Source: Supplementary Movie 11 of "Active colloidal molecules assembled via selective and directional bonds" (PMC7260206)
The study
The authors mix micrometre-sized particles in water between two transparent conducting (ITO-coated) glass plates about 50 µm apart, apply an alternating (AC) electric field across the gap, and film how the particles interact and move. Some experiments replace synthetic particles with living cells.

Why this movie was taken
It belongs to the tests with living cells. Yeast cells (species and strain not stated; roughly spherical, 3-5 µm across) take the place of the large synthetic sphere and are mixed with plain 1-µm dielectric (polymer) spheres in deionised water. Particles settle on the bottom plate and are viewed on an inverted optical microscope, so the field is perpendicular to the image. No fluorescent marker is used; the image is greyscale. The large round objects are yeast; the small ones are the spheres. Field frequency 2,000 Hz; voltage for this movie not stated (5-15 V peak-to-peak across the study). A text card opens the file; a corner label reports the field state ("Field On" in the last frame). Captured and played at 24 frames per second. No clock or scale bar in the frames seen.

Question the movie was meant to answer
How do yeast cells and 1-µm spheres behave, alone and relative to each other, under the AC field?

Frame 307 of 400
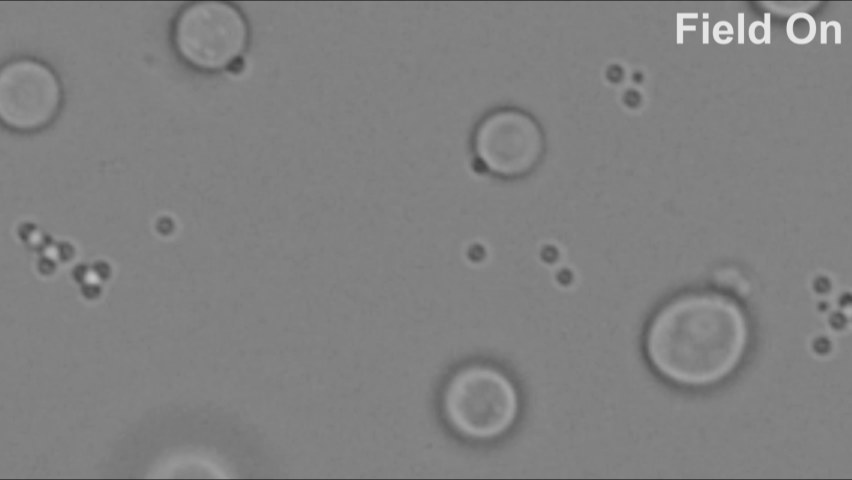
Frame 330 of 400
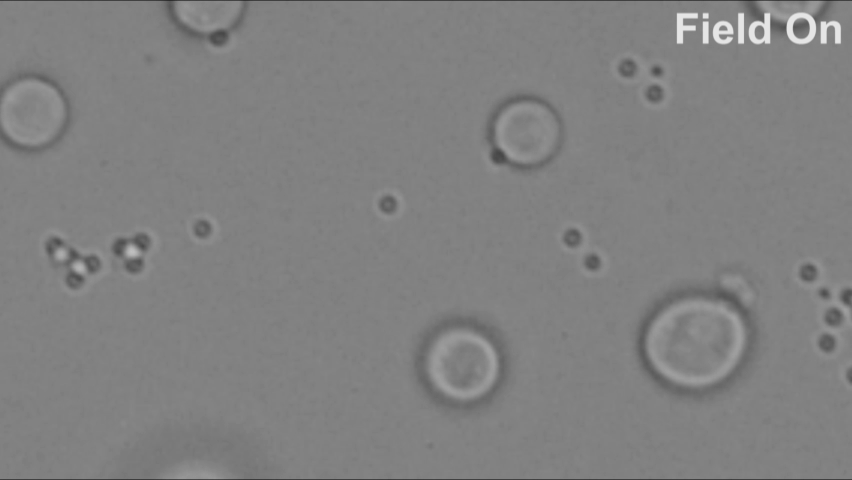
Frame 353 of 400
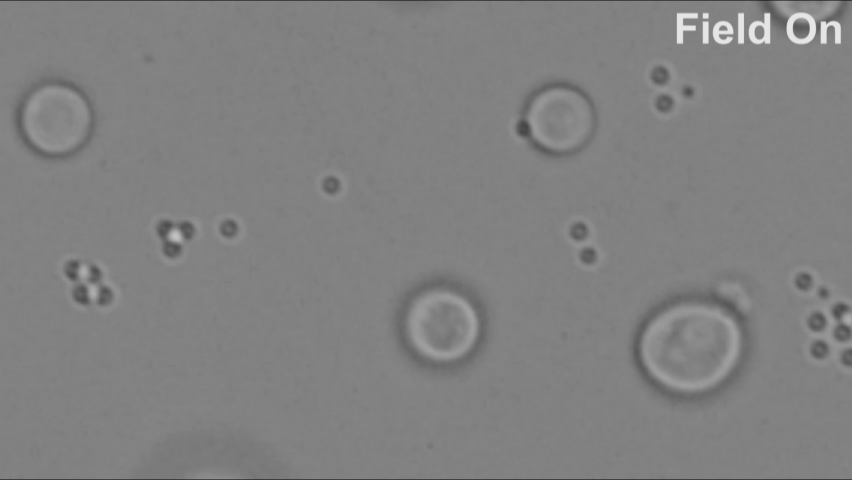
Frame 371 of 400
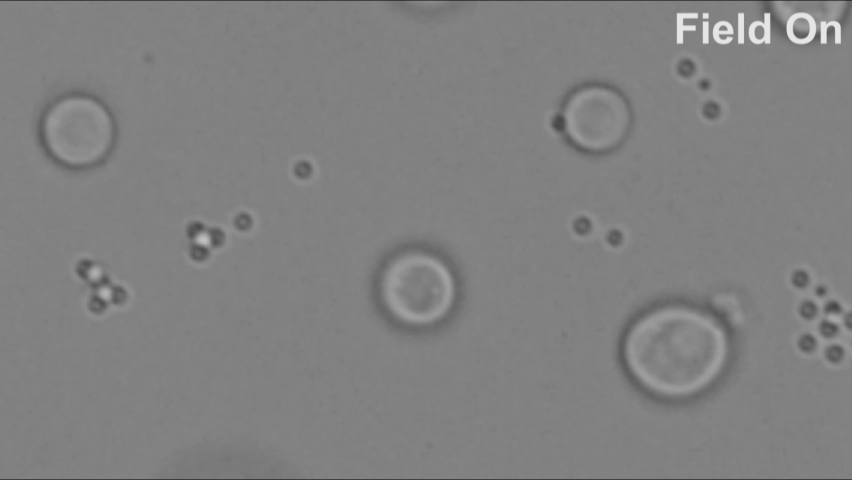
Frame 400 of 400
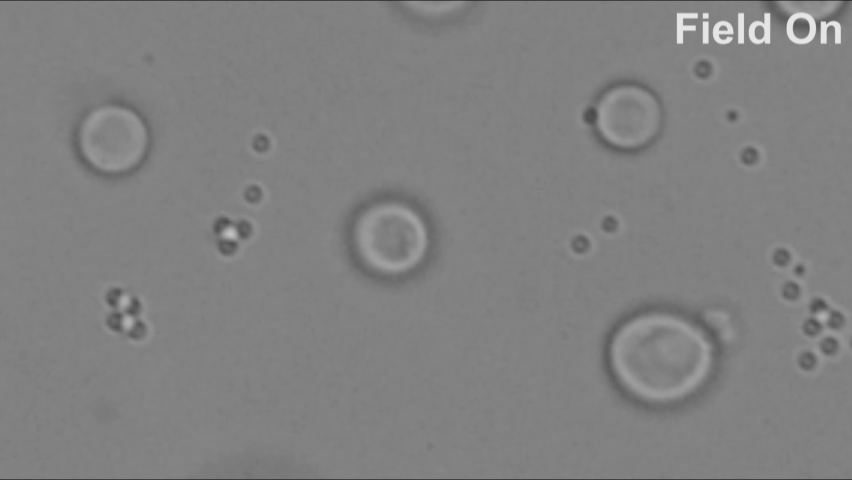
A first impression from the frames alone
The sphere-free cell glides about 10 µm without visibly rolling or spinning. Seen: the cell crosses roughly 2.5 of its own diameters almost straight, with no partner visible at its rim. In the close-ups a small bright granule stays on the same side of the interior, away from the heading, from about frame 322 to 400. A cell rolling on the plate over that distance should carry the granule through a large angle. Inference: the cell slides with a fixed orientation, as expected if a body-fixed asymmetry (bud scar, uneven wall, hidden sphere beneath) sets the direction. Free cytoplasmic granules could stay put for other reasons, so one granule is weak evidence.

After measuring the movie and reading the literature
A lone yeast cell slides without rolling
With the field on, one yeast cell with no visible partner slid about 11 µm in 4 seconds without rolling, but it turned slowly by about 25 degrees while its heading stayed the same, so a fixed mark on the cell is probably not steering it.

Limits first. The drive could not be tested: there is no sphere-free sample, no field-off period in this movie, no view beneath the cell and no flow map. In Movie 13, lone yeast moved 7-20 px/s with the field off and 3-15 px/s just after it came on, so that movie does not show field-driven motion of lone cells.

What is seen concerns one cell. With no visible bead it crosses 187 px, roughly 11 µm, between frames 307 and 400, straying at most 6.4 px, at 45-58 px/s. Dust on the glass stays put while objects move in several directions, so the stage is not drifting.

The first reader was right that it does not roll. The whole interior pattern matches between frames 280 and 390 at 0.96-0.99 after a small in-plane turn, with at most 0.5 px shift and 5% stretch along the heading. Rolling would need about 268°; simulated tilts of 45° or more break the match. A tilt of up to about 20° could be missed. This was shown for this cell only: the second lone cell's pattern changed over frames 82-270.

The reader was wrong that it does not turn. It rotates about 25° in the plane, mostly after frame 340. Its heading changes by only 1±7° against a body turn of 24°. If a bud scar or uneven wall steered it, heading should have turned too. Four of five lone cells measured show heading and body changing differently, including one that reversed course; the fifth, an oval cell, does not discriminate. The weakness is the control: of two bead-carrying cells, one turns with its heading and one does not. Outside flow may thus hide body-fixed steering, and I put that rival at about 17%.

The cause is inferred. Uneven electrohydrodynamic flow set by the surroundings fits best, at about 50%. Uniform flow does not fit, as nearby spheres move differently. A push straight away from the budded cell does not fit the heading. A hidden sphere remains possible.

The paper's text and Fig. 6b describe only bead-carrying yeast. Fig. 1 and Supplementary Figs 16-18 do not show lone yeast moving. The nearest opened work is the source itself; what is left is one cell's sliding without rolling, a modest and fairly expected detail.

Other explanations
1. Body-fixed asymmetry (bud scar, uneven wall) steers it: about 17%. For: fixed tilt, straight path, oval cell and one window not discriminating. Against: 24° turn with 1±7° heading change, about 3 s.e. in one cell, and 3 other cells. External flow could mask such steering, since it seems to do so in one bead-carrying cell.
2. Hidden 1-µm sphere beneath: about 13%. For: speed is like that of bead-carrying cells (windowed 15-52 px/s); wider halo; dark rear interior patch. Against: that patch turns with the body; no bead at the rim; by geometry a bead touching plate and cell should lie almost at the rim. Not excluded.
3. Direct push by one neighbour (large budded cell): about 12%. For: it is 226-295 px away and the cell moves away from it after 307. Against: the cell heads at about 118°, while the direction straight away from that cell is -164°, 180°, 156°, and it speeds up as the gap grows.
4. Simple uniform flow: about 6%; nearby spheres differ.
5. Rolling or Quincke rotation: under 2%; texture conserved.
6. Stage drift, splice, focus artefact: under 1%.
Field alignment holding the cell upright could explain the lack of tilt, but oval cells lie flat in view with the field on; not shown.

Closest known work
Nearest opened: PMC7260206 (source): same field and cells, EHD propulsion of yeast-sphere pairs. Left as new: a partnerless yeast cell sliding without rolling, with body turn not matched by heading, in 1 cell.
PMC8928473 (opened in passages): review; electro-osmotic flow on an isotropic sphere is symmetric, active motion comes from asymmetry, and EHD-driven dimers are cited; no lone yeast found in the passages.
PMC10968096 (opened in passages): ICEO vortices at patterned electrodes turn yeast out of plane; here there is translation without such turning.
PMC10624688 (opened in passages): Quincke rollers between ITO plates, DC, oil, mm/s; similar geometry but they roll.
PMC3988152 and PMC10558450: abstract openings only (cell self-rotation; AC-propelled dimers). Seven searches made; no match found.

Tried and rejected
Whole-background drift correlation gave a spurious peak, replaced by dust specks. Long registration of AB_right and the second free cell to a first frame lost lock; step-wise registration used, which can accumulate error: the second cell's turn is 16-21° by direct match but +41° by steps between wider windows. Import and file-name errors in checks were rerun. Movie 13 as a replicate of propulsion was rejected because field-off speeds are similar. The claim that bead-carrying cells always turn with their heading was dropped: 1 of 2.

